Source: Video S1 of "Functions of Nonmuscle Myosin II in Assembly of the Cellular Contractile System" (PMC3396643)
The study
The authors treat spreading REF52 rat embryo fibroblasts with blebbistatin, a drug that inhibits the motor activity of nonmuscle myosin II, then wash it out and study the cell's actin and myosin II system by fluorescence and electron microscopy.

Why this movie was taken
It is the live-cell view of the washout. One cell expresses mCherry-actin (actin) and GFP-MRLC (myosin regulatory light chain, reporting myosin II). It was kept in 100 µM blebbistatin for 1 h in the dark, washed twice in drug-free medium and filmed from about 1 min after washout. Four panels: DIC top left; the two fluorescence channels in grey, apparently GFP-MRLC top right and mCherry-actin bottom left (inferred by matching them to the merge colours); merge bottom right, MRLC green and actin red. The printed clock runs from 01:00 to 17:30, read as min:s after washout; 67 frames, so about 15 s apart. 100× objective, 34 °C; no scale bar is visible in the frames seen.

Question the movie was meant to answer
How do cell shape, the cell edge, and the distributions of actin and myosin light chain change, if at all, over time after the drug is removed?

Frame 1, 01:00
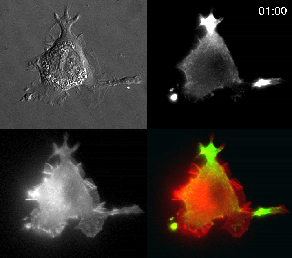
A fibroblast pulls on its surroundings with actin filaments crosslinked and slid by bipolar filaments of nonmuscle myosin II. Arp2/3- and formin-driven actin polymerisation pushes the edge outward, while myosin II normally gathers actin into bundles and stress fibres anchored at adhesions, and retracts the tails. Blebbistatin holds the motor in a state that binds actin weakly, so tension falls while polymerisation continues. Washing it out asks how motor activity rebuilds contractile order from that relaxed network.

One minute after washout, the cell still looks organised by protrusion more than by tension. Actin fills thin lobes and short spikes around the margin, but no long stress fibres cross the body. MRLC is mostly diffuse and finely grainy, weaker over the nuclear region, and largely absent from the actin-rich outer lobes, with only a few faint specks in one of them. Its brightest accumulations lie in the forked process, the slender side process and a small spot at the opposite corner. The two processes are probably tails the cell could not retract under the drug, where myosin II collected, although thickness could add to the signal. The compact spot is less certain: at this dose blebbistatin forms fluorescent precipitate that sticks to surfaces and is hard to wash out (PMC4886532), although actin marks the same spot. With no pre-washout frame, I cannot say whether recovery has already begun.

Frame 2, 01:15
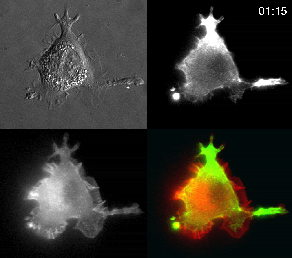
The cell is still mainly protruding, with no clear sign of contraction yet. Actin-rich lobes at the base spread a little and become rounder, the lower-left one with clearer radial ribs, probably small bundles within a polymerising lamellipodium. The tails keep their length, and no stress fibres cross the body.

Myosin II may be starting to redistribute. MRLC rises in the body, at the base of the forked process and along more of the side process. It also sharpens along the concave margins and shows more grains in the lower-right lobe. Motors regaining strong actin binding could join cortical actin there, and filaments could assemble in the lobe. However, MRLC brightens almost everywhere within 15 s while actin does not. That is too fast for new synthesis, and focus or exposure could contribute, especially where tails are saturated. The changed pattern in the lobe and margins is more suggestive than the overall gain, but dim structures could simply have become visible.

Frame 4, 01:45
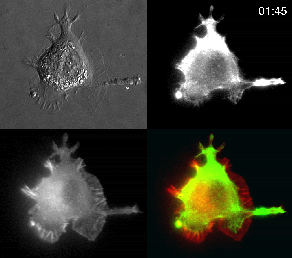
The cell is now protruding and, probably, beginning to pull at the same time. Along the right flank, polymerisation spreads a thin actin sheet that merges with the lower-right lobe into one ribbed fan, its outer band still without detectable MRLC. On the opposite flank, a broad actin patch becomes a few stiff spikes reaching farther out. Bundling of its filaments while their tips grow would do this, although a ruffle settling flat could look similar.

The only hint of retraction is small: the MRLC-rich spot at the lower-left corner moves toward the body in successive frames as its small satellite disappears. Returning myosin tension would explain this, but so would weakened adhesion. The side process keeps its length, so its tail is not yet being drawn in.

MRLC keeps rising, especially along the left margin and upper body, and grains extend through both lower lobes behind the edge. This persistence makes a brief focus shift less likely and fits myosin II assembling there, though fading drug fluorescence or quenching could also affect the overall gain. No stress fibres are visible yet.

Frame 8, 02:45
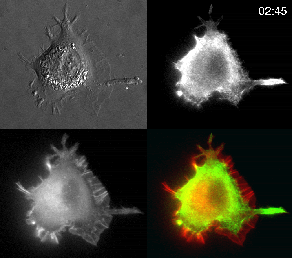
Myosin II is now moving out of one store and assembling in the lamella. The forked process loses about two thirds of its MRLC steadily over the minute, with the bright zone drawing back to its base, while its actin and arms change little. Thinning or lost cytoplasm should have dimmed actin too, so motors probably travelled inward on actin, or filaments disassembled and their subunits diffused away. The side process stays MRLC-rich and its tip has not retreated.

Along the right flank, MRLC spreads outward as grains and short strands behind the still advancing, MRLC-poor actin fan. New filaments there could begin to gather actin, but no stress fibres are visible.

The lower-left lobe breaks its smooth actin rim into clumps and spikes, and gaps open between them. Motors concentrating just behind may be pulling the sheet back between anchored ribs, although locally reduced polymerisation could do the same.

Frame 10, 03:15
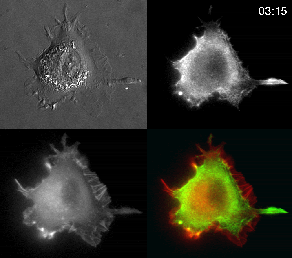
The edge is now being reworked locally: one sector collapses while its neighbour spreads. In the lower-left lobe, the actin spikes draw back within 15 s into bright clumps, with strong DIC relief by 03:15, so the sheet is probably folding up and retracting. MRLC spots lie just behind it, consistent with myosin pulling on poorly anchored actin, though ruffling from lost adhesion would look similar. Around the adjacent left corner, a thin actin sheet pushes outward, so polymerisation is still active there.

The right fan stops advancing smoothly, and its margin becomes notched between ribs, some of which seem to converge. Behind it, MRLC strands now line up more clearly along the flank, an early sign that myosin II filaments may be ordering actin parallel to the edge.

MRLC and actin both dim by about 15% across the body in the last 15 s. A shared drop points to illumination or focus rather than myosin leaving, so further dimming of the forked process is not clearly specific. In the side process, MRLC withdraws mainly from the proximal part; its tip stays put.

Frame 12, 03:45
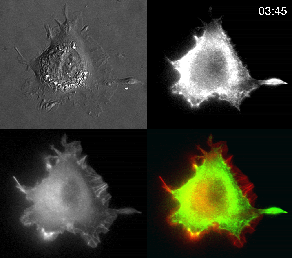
The cell keeps rebuilding its edge, while its myosin II stores change locally. At the forked process, an actin sheet fills the space between the central and right arms, now broad and rounded, so branched polymerisation is probably still pushing membrane outward there. Along the right flank the fan breaks further into folds and converging ribs, and the lower-right margin becomes scalloped. That fits ribs resisting an inward pull, though unsupported membrane could also ruffle.

The side process keeps its tip but narrows at its neck and swells into a spindle in MRLC, actin and DIC. Cortical contraction could squeeze cytoplasm outward, so this need not be myosin travelling.

The compact MRLC spot in the lower-left lobe holds until 03:30 and has shrunk to a small remnant by 03:45, by dispersing or leaving focus. Nearby, MRLC lines begin to edge the lobe between small bright points. Body MRLC jumps in the same step, over the nuclear region and lamella alike and too widely for that spot to supply. Display scaling may be responsible, so I would no longer read the earlier whole-cell rises as recruitment. No long stress fibres are visible.

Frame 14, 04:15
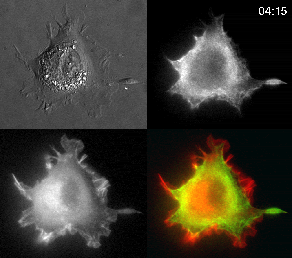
Myosin II now appears to be organising into tension-bearing cables along the cell's margins. As body MRLC dims, thin MRLC lines stand out along both sides of the lower-left lobe, meeting at its tip, and along the lower-right margin toward the side process. The MRLC border bows inward between pointed corners, as expected if contractile bundles pull between adhesions. Part of this clarity comes from reduced saturation, but the lines are longer and more continuous than the earlier grains. Actin does not yet show matching long stress fibres.

Outside this border, actin keeps polymerising but is increasingly folded. The right fan condenses into thick ribs, and the left-corner sheet narrows to a pointed lobe, probably as it retracts or ruffles. The sheet at the forked process still broadens, with an MRLC streak along the right arm behind it, so protrusion and contraction coexist. The left spike's actin bundle thickens back toward the body, perhaps reinforced under load. The side process keeps its length, so tail retraction remains unseen.

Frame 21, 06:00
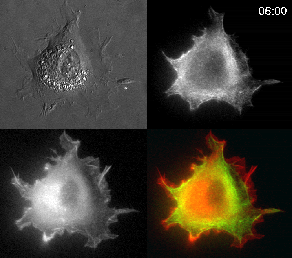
Myosin II is leaving the side process, its last conspicuous store, as that tail begins to shorten. MRLC there falls strongly while body MRLC changes much less and a thin actin core remains. The spindle slims and its tip draws back slightly over several frames, so both motor redistribution and cytoplasm draining toward the body probably contribute.

The forked process is also tightening: its rounded actin sheet becomes concave between two pointed arms, with MRLC now along both. Between the lower corners, actin ruffles shrink and leave a smoother MRLC-lined arc, supporting tension between anchored points, although actin there still lacks obvious long bundles.

Polymerisation continues where the border is less settled. The right flank grows a new sheet around a stiff spike as MRLC strands spread outward behind it. The left spike loses its single bright shaft and splays into a short, ribbed sheet, so the reinforcement I suggested did not last. Nearby, another spike swings out, then fades by 06:00, implying weak anchorage.

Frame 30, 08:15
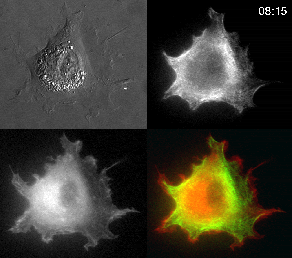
Myosin II is extending its network into the actin-rich periphery, leaving a narrower protrusive rim. Along the right flank, MRLC strands multiply into a mesh that reaches farther out, while the outer actin edge hardly moves overall, so the MRLC-poor rim narrows modestly from its inner side. Motor filaments probably assemble on lamellipodial actin and convert it into contractile lamella, although slightly brighter MRLC could also reveal faint strands near the edge. The stout spike thins and lengthens into a single fine process, so growth or bundling continues there. Another straight actin spike crosses the lower arc at 07:45 and is gone by 08:15, too brief for a stress fibre.

Actin now begins to match the myosin pattern. Short actin bundles run along the concave margins of the lower-right lobe and the edge of the lower-left corner, where MRLC also lies. MRLC lines stood out there by 04:15, before actin bundles were clear, so myosin may be gathering actin, though ruffles could have hidden it.

MRLC lines both arms of the forked process almost to their tips. The lower-left corner becomes longer and more pointed, so its adhesion holds while actin still extends it. The side process has nearly emptied of MRLC, yet its tip stays at the slightly shortened position, so MRLC loss has not led to full retraction.

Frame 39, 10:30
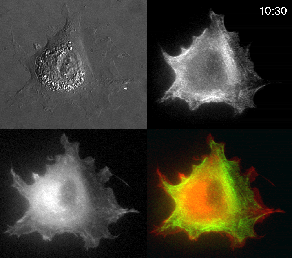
Myosin II continues to organise the lamella from a grainy mesh into aligned strands. Across the right flank MRLC resolves into finer lines running roughly along the margin, and in the lower-left corner it extends farther toward the lengthening tip, so motor filaments probably assemble on actin already under load between adhesions. Whole-body MRLC dims slightly, which sharpens these lines. Short actin bundles run with MRLC in the two lower corners and at the base of the side process, but no long stress fibres cross the body.

Contraction and protrusion remain interleaved. The forked process loses the actin cap on its right arm and its sides tighten, while actin pushes a new MRLC-poor sheet into the gap beside the side process. Along the upper-left margin, small actin points thicken into bright ruffles, raised in DIC. The side process keeps its tip as MRLC thins further.

The fine right-hand process swings through a wide arc, up and then down, while its base broadens into a sheet. Its shaft is therefore largely unattached, so its apparent length is an unreliable measure of growth.

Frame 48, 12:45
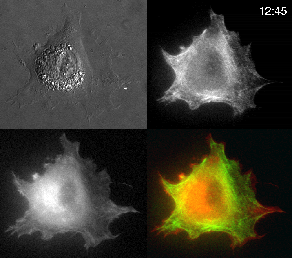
Protrusion is losing ground to the contractile lamella, mainly along the right flank. The MRLC-poor actin rim there loses about two fifths of its width as MRLC strands advance outward and the actin edge falls back, until the strands lie close to the edge. The sheet beside the side process also withdraws, so that protrusion was short-lived. On the other side of this process, the margin deepens into a smoother arc. Lines of both MRLC and actin now converge on the base of the side process, whose tip stays put, so it probably serves as an anchor for tension rather than a retracting tail. Weaker actin polymerisation could narrow the rim too.

MRLC also becomes more evenly spread: the band beside the nucleus loses contrast, while a short, bright MRLC segment persists on the margin below the forked process. On the upper-left margin, a ruffle rounds into a compact actin knob, raised in DIC and now containing some MRLC, probably folded cortex, so thickness adds to its signal. The left spike shortens only slightly. The loose right-hand process fades and curves, implying little tension along it. Actin bundles in the lower-right corner remain short, and no long stress fibres are detected.

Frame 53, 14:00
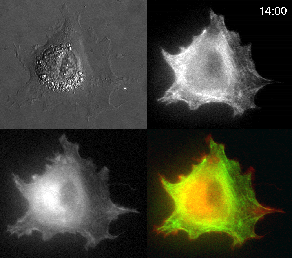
The cell is settling into an anchored shape in which protrusions are short-lived while the outline as a whole holds its area. At the lower-left corner the fine actin spikes shorten and blunt into clumps while the MRLC lines behind them keep their place, so the lengthening seen earlier has stopped, probably because retrograde pull now matches or exceeds polymerisation. Behind them, an actin line appears along the small arc under this corner, as a marginal bundle would. The right flank's MRLC-poor rim thins a little more because MRLC strands move outward rather than because the edge retreats, leaving a small actin tuft at one corner.

The actin knob on the upper-left margin flattens over the minute, losing its DIC relief and MRLC signal, so it was probably a transient fold rather than a lasting myosin store. Small ruffles nearer the forked process persist, so polymerisation has not ceased. The bright MRLC segment below that process also persists, as a stable marginal bundle would.

MRLC rises by a similar third or more over body, nuclear region and lamella, which suggests focus or scaling, not recruitment. The concave arcs and side-process tip hold, implying that adhesions balance tension; long actin stress fibres remain unseen.

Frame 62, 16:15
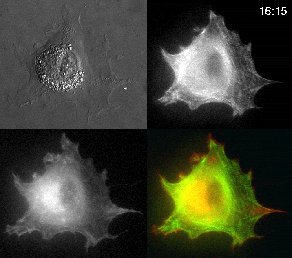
The cell's contractile margin is nearly balanced, while actin still pushes out a ruffle where the membrane is poorly held. On the upper-left margin below the forked process, an actin-rich fold bulges out from about 15:00 and becomes a looped, DIC-raised ruffle by 16:15. It carries only faint MRLC, while the bright MRLC segment at its base stays in place. Polymerisation probably lifts membrane beyond a stable bundle, without anchoring it.

Elsewhere, the concave arcs and corners largely hold, as expected if adhesions match myosin tension. Short actin bundles now trace the arcs of both lower corners together with MRLC, so the margin has gained contractile cables even though long stress fibres across the body remain unseen. The right-flank actin tuft shrinks to a small point, and MRLC there becomes a finer, more even mesh with fewer coarse grains, perhaps as motor filaments spread along actin. At the side process, actin is drawn into bundles that meet at its base, and after 15:30 a faint, thin actin tip grows back toward the position it held before its earlier shortening. Brighter body MRLC blurs its inner bands, possibly through focus or scaling.

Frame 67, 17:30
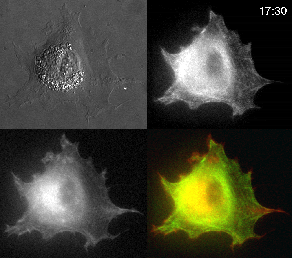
The cell has reached a near-balance between myosin tension and adhesion. Its concave margins and anchored corners barely move over the last 75 s, and the side process keeps its length although little MRLC remains in it. The actin-rich ruffle below the forked process persists, with a looser outline but no clear advance, while the bright MRLC segment at its base holds. Polymerisation therefore probably continues beyond that bundle without winning new attachment.

MRLC brightens slightly in the body as it dims in the lower-right lamella and its coarse grains and strands in the lower-left lobe soften. Uniform gain would not do both, so some motor filaments there may have dispersed or the body may have thickened, but a focus shift could also explain it.

Over the whole movie, the clearest recovery is MRLC clearing from the processes and organising into lamellar strands and marginal arcs, with short actin bundles joining them, as the actin-rich rim narrows almost to nothing on the right flank. Long actin stress fibres across the body never became visible, although body haze could hide thin bundles. Tail retraction was limited to a modest shortening of the side process, whose thin tip later grew back.

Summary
Actin polymerisation pushes a fibroblast's edge outward, while myosin II filaments gather and pull actin between adhesions. At 01:00 protrusion dominates: actin fills thin lobes, while MRLC is mostly diffuse and concentrated in the processes. By 02:45 the forked process has lost most of its MRLC, and grains and short strands appear behind a broad, MRLC-poor actin fan on the right flank. From about 03:15 lobes collapse, fold and regrow as MRLC lines form along the margins. Between 04:15 and 06:00 the side process loses two thirds of its MRLC and shortens modestly, and MRLC lines border inward arcs between pointed corners. From 08:15 to 12:45 the right flank's MRLC-poor rim loses more than half its width, as MRLC strands move outward and the actin edge falls back less, probably because contractile lamella takes over the protrusive network. Short actin bundles join MRLC at the lower corners from about 08:15. By 17:30 the arcs and corners barely move, as expected if adhesions balance tension. One ruffle persists, so local protrusion continues.

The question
The movie answers this partly. Shape and edge change clearly: broad, ribbed lobes (01:00, 02:45) give way to concave arcs between anchored corners (06:00 to 17:30). The cell does not shrink: its outline spreads by about 30% between 02:00 and 07:00, then changes by no more than about a tenth. MRLC redistributes clearly, from accumulations in the processes to lamellar strands and marginal lines (compare 01:00, 06:00 and 12:45). Actin changes mainly at the periphery: its rim shrinks and short marginal bundles form, but long stress fibres across the body never become visible, perhaps hidden by body haze. Whole-cell MRLC intensity is unreliable because focus or display scaling varies. This is one cell, without pre-washout or continued-drug frames, so the link to restored motor activity remains an inference. Fluorescence excitation can also inactivate blebbistatin, and its precipitates make complete washout difficult (PMC4886532).

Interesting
1. The side process loses MRLC and DIC relief, yet shortens only by roughly a tenth to a fifth, mostly between 04:15 and 05:00. It holds there for ten minutes while actin and MRLC lines converge on its base, and its thin tip regrows after 15:30. It may change from a swollen tail into an anchor. I am confident of the loss, unsure of the mechanism. Photoactivatable MRLC with a volume marker would separate motor export from thinning; paxillin imaging and laser cutting would test anchorage.

2. Marginal MRLC lines are clear by 04:15, but matching short actin bundles in the lower corners only by about 08:15. Myosin may order sparse actin before thicker bundles form. In other cells, myosin II pulses reorganise cortical actin into bundles, and blebbistatin treatment almost abolishes this (PMC7877910). Moderate confidence, since early ruffles and haze could hide actin; TIRF or super-resolution imaging, then EM of the same cell, would test the order.

3. From about 15:00 an actin ruffle grows beyond a persistent, bright MRLC segment below the forked process. A stable bundle may limit adhesion there, or merely lie beneath dorsal ruffling. Low confidence. Severing the segment while imaging adhesions, and separately inhibiting Arp2/3, would test whether the bundle restrains spreading and branched actin drives the ruffle.

